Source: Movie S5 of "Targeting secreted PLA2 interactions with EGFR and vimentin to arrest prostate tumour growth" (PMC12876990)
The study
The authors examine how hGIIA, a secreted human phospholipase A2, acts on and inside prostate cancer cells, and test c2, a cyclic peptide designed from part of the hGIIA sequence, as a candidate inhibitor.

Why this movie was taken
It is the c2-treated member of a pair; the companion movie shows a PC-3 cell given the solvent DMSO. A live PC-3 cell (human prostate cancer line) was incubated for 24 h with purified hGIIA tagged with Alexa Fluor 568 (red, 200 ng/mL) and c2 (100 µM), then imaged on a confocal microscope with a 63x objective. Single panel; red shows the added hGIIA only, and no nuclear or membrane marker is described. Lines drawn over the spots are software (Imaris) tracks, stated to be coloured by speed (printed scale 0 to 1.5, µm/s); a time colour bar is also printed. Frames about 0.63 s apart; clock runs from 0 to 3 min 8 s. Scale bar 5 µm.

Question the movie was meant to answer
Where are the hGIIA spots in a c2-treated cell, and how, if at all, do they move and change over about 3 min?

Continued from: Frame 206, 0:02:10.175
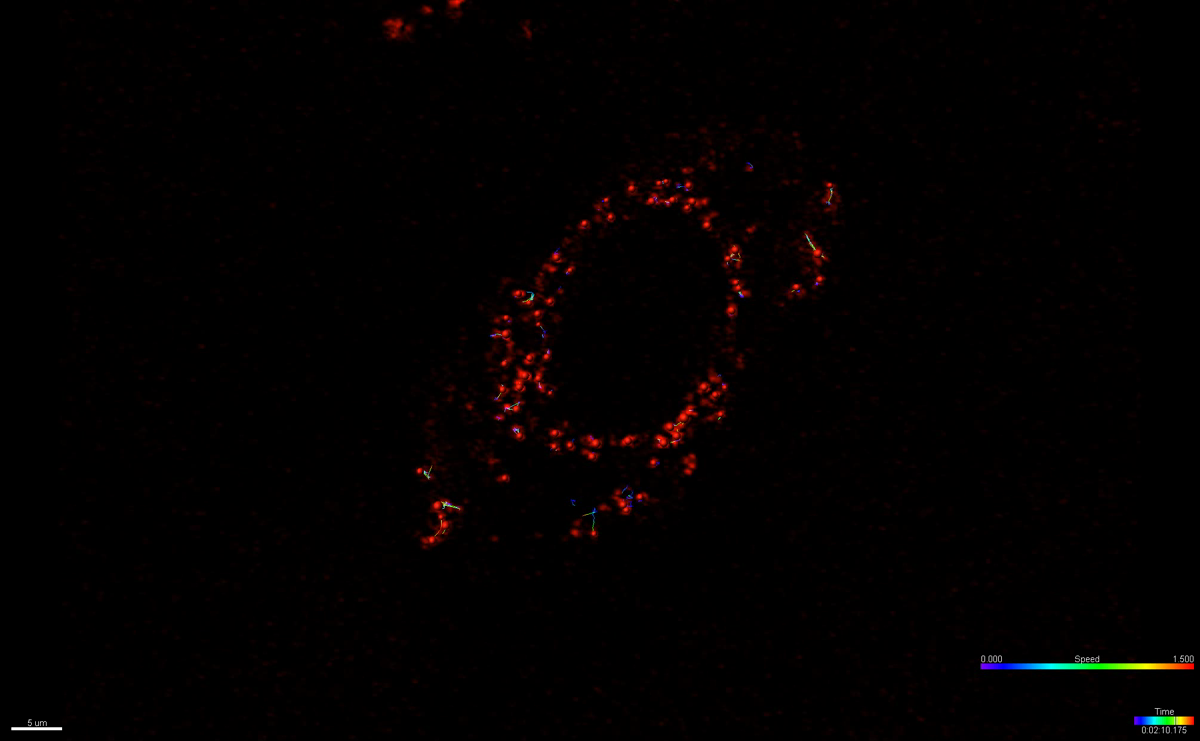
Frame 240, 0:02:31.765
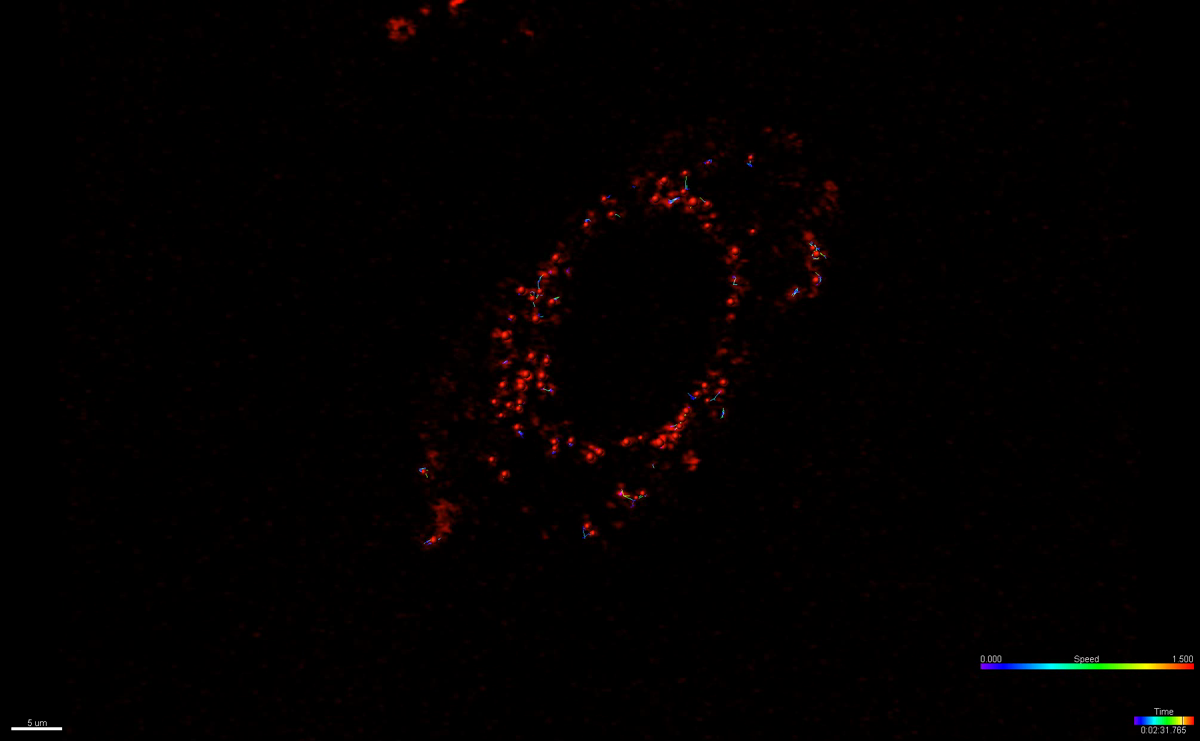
The cell still confines its hGIIA-loaded compartments around the nucleus, and the outward run below it ends within about 2 s. The running spot covers nearly another 1 µm, for a total of about 3 µm, then stops and fades within a further second or two. Dim signal remains where it stopped, so it probably settled slightly out of focus. Its track stays drawn for several seconds with no bright spot along it, but only because each path is displayed for about 13 s; the visible spot made that path. A brief motor pull followed by renewed restraint fits well.

The spot that shifted with it stays within about 1 µm or so of where it stopped. A second spot sharpens close beside it by about 2:18, and this new pair then holds together to the end of the interval.

The lower outlying patch keeps a long angular track for several seconds, then blurs into haze and loses it, while the far end of the upper right patch also becomes hazy. Earlier blurring there reversed, so focus change is likelier than release of hGIIA.

The isolated spot beyond the lower left flank remains restrained, and the nucleus stays free of spots.

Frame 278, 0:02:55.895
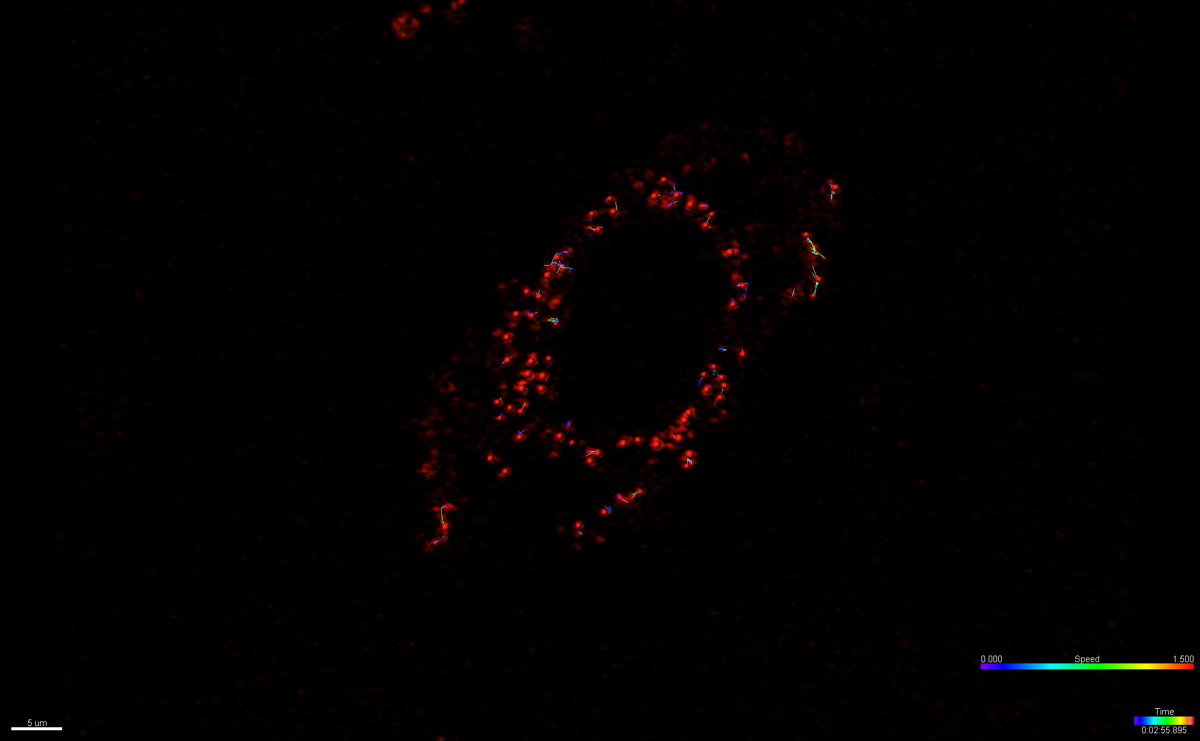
The cell still confines its hGIIA-loaded compartments around the nucleus, with local reshuffling but no net transport over another 24 s. The isolated spot beyond the lower left flank has barely moved, so its restraint has now lasted nearly the whole movie.

In the loose group below the nucleus, a distinct spot appears at about 2:46 in the gap between the two sets of spots, roughly 2–3 µm from each. It brightens within one frame beside a dim patch already seen there, with no spot visibly travelling in, then stays within about 0.6 µm for the remaining 10 s. Cargo rising into focus is therefore likelier than one of the outward movers being pulled back by dynein. A lone spot off the upper right flank, probably the one that drifted free earlier, fades without visibly travelling, most simply by leaving focus.

Both outlying patches regain distinct spots, again favouring focus change over release. Their long, fast tracks and the branched ones on the upper left flank lie among crowded spots, so they are weak evidence for motor runs. No spots enter the nucleus.

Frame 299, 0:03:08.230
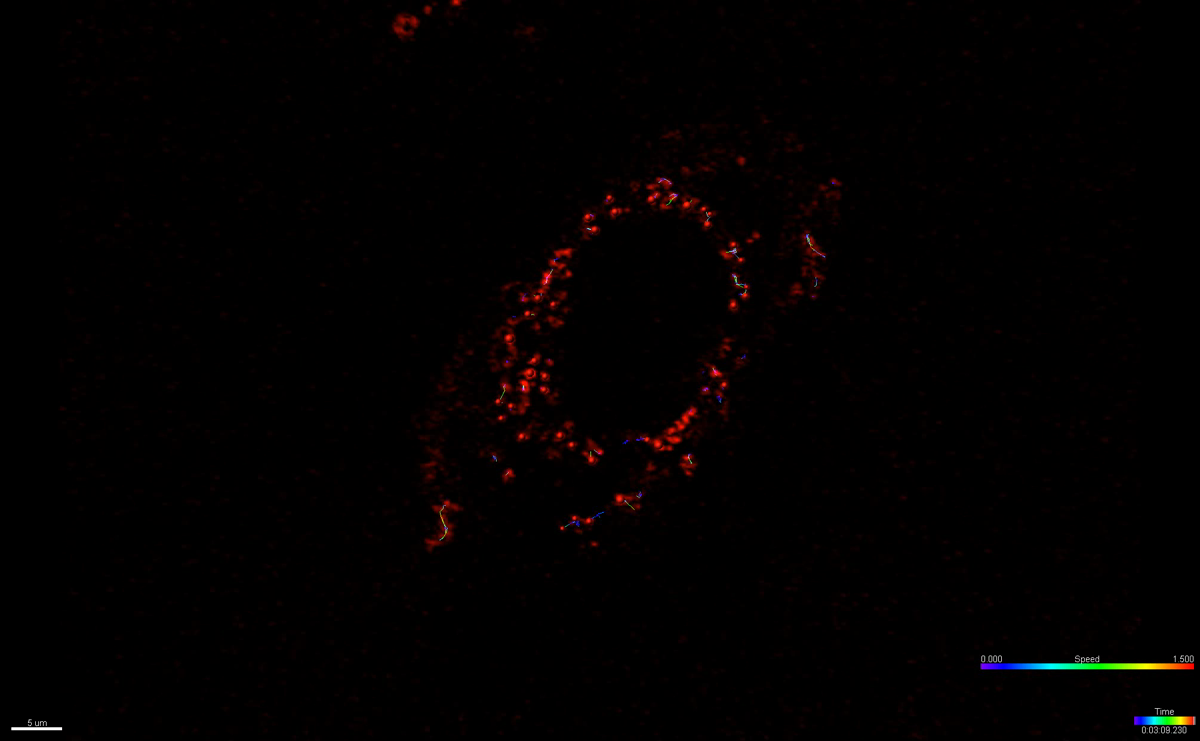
The cell ends the movie with its hGIIA-loaded compartments still confined around the nucleus, while one of them creeps in two steps. In the loose group below the nucleus, the spot that recently appeared in the gap moves about 1 µm along the group in the first 4–5 s, pauses for 3–4 s, then moves another 1 µm or so in the last 5 s, reaching the spots at the outer end. Its low-speed track follows the visible spot, so a linking error is unlikely. At about 0.2 µm/s within each step, it is several times slower than the earlier outward run. A motor pulling against drag or a tether is plausible, as is local cytoplasmic flow.

The isolated spot beyond the lower left flank stays restrained, while the upper right patch blurs again, probably through focus. The nucleus never gains spots.

Over about 3 min, therefore, c2-treated PC-3 cytoplasm holds internalised hGIIA in mostly confined compartments, with occasional local moves and no net transport. The companion DMSO cell scatters its hGIIA spots much more widely, and they wander more: after 10 s only about a quarter still have a spot within 0.5 µm, against about two-thirds here. That fits a report that c2 slows hGIIA trafficking (PMC13222947), but one cell of each kind cannot prove cause.

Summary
The PC-3 cell takes up added hGIIA and, after 24 h with c2, holds it in many discrete cytoplasmic compartments, probably late endosomes or lysosomes. From 0:00 to 3:08 these ring a dark oval, almost certainly the nucleus, with more in a loose group below it and in two outlying patches. The nucleus gains no visible spots.

Most compartments appear tethered or crowded: the ring stays recognisable, and one isolated spot remains within about 1 µm throughout. Others have more freedom. One spot drifts about 1 µm off the upper right flank by 1:53. Below the nucleus, one spot runs about 3 µm outward around 2:10, peaking near 0.7 µm/s, with a neighbour shifting about 2 µm the same way; another creeps about 2 µm in two steps after 2:56. Short motor pulls against restraint, or cytoplasmic flow, would explain these moves. The outlying patches repeatedly blur and sharpen, more likely through focus change than release. No net inward or outward transport appears.

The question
Largely answered for this cell. Within this focal plane hGIIA spots are mainly perinuclear, with outlying patches and no visible nuclear entry (0:00, 0:33, 1:29, 2:10, 3:08). Most spots jostle locally: after 10 s about 64% still have a spot within 0.5 µm, against 9% expected by chance. A few move 1–3 µm (1:53, 2:10, 3:08). Many tracks coloured near 1 µm/s join neighbouring spots that stay put, so they exaggerate transport; each line also remains on display for about 13 s. Signal in the cell falls by about 30%, most strongly at the upper pole, which bleaching or focus drift could explain without loss of hGIIA.

In the companion DMSO cell, spots scatter through the cytoplasm and only about 26% pass the same 10 s test (chance 6%). Other work reports that c2 slows hGIIA trafficking and disrupts hGIIA–vimentin binding (PMC13222947). These two movies agree with slowing, but one cell of each cannot show that c2 causes the slower motion or the perinuclear layout.

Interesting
1. The slow motion is not what simple release from vimentin predicts, since vimentin-bound hGIIA vesicles are reported to be the slower ones (PMC13222947). c2 might instead favour another restraint, such as ER contacts, which hold endolysosomes near the nucleus and reduce their motility in other cells (PMC8316374), or aggresome-like clustering. Low confidence; test with labelled vimentin, ER and LAMP1 in many cells, with and without c2.

2. Restraint differs between compartments: the isolated spot stays put while the loose group below the nucleus rearranges, and one spot there runs outward about 3 µm, visibly leading its track. Motors can therefore probably still move some cargo with c2. Moderate confidence in the difference, low in the cause; test with 3D tracking alongside labelled microtubules, then nocodazole or vimentin knockdown.

3. A ring about 2–2.5 µm wide with a dark centre persists in a probable neighbouring cell (0:00, 3:08). hGIIA might line a swollen endosome, or small spots might sit in a circle. Rimmed discs in the left cluster are not evidence for this, because they are balls drawn by the tracking software. Low confidence; test with super-resolution z-stacks and LAMP1 or Rab7 labelling.

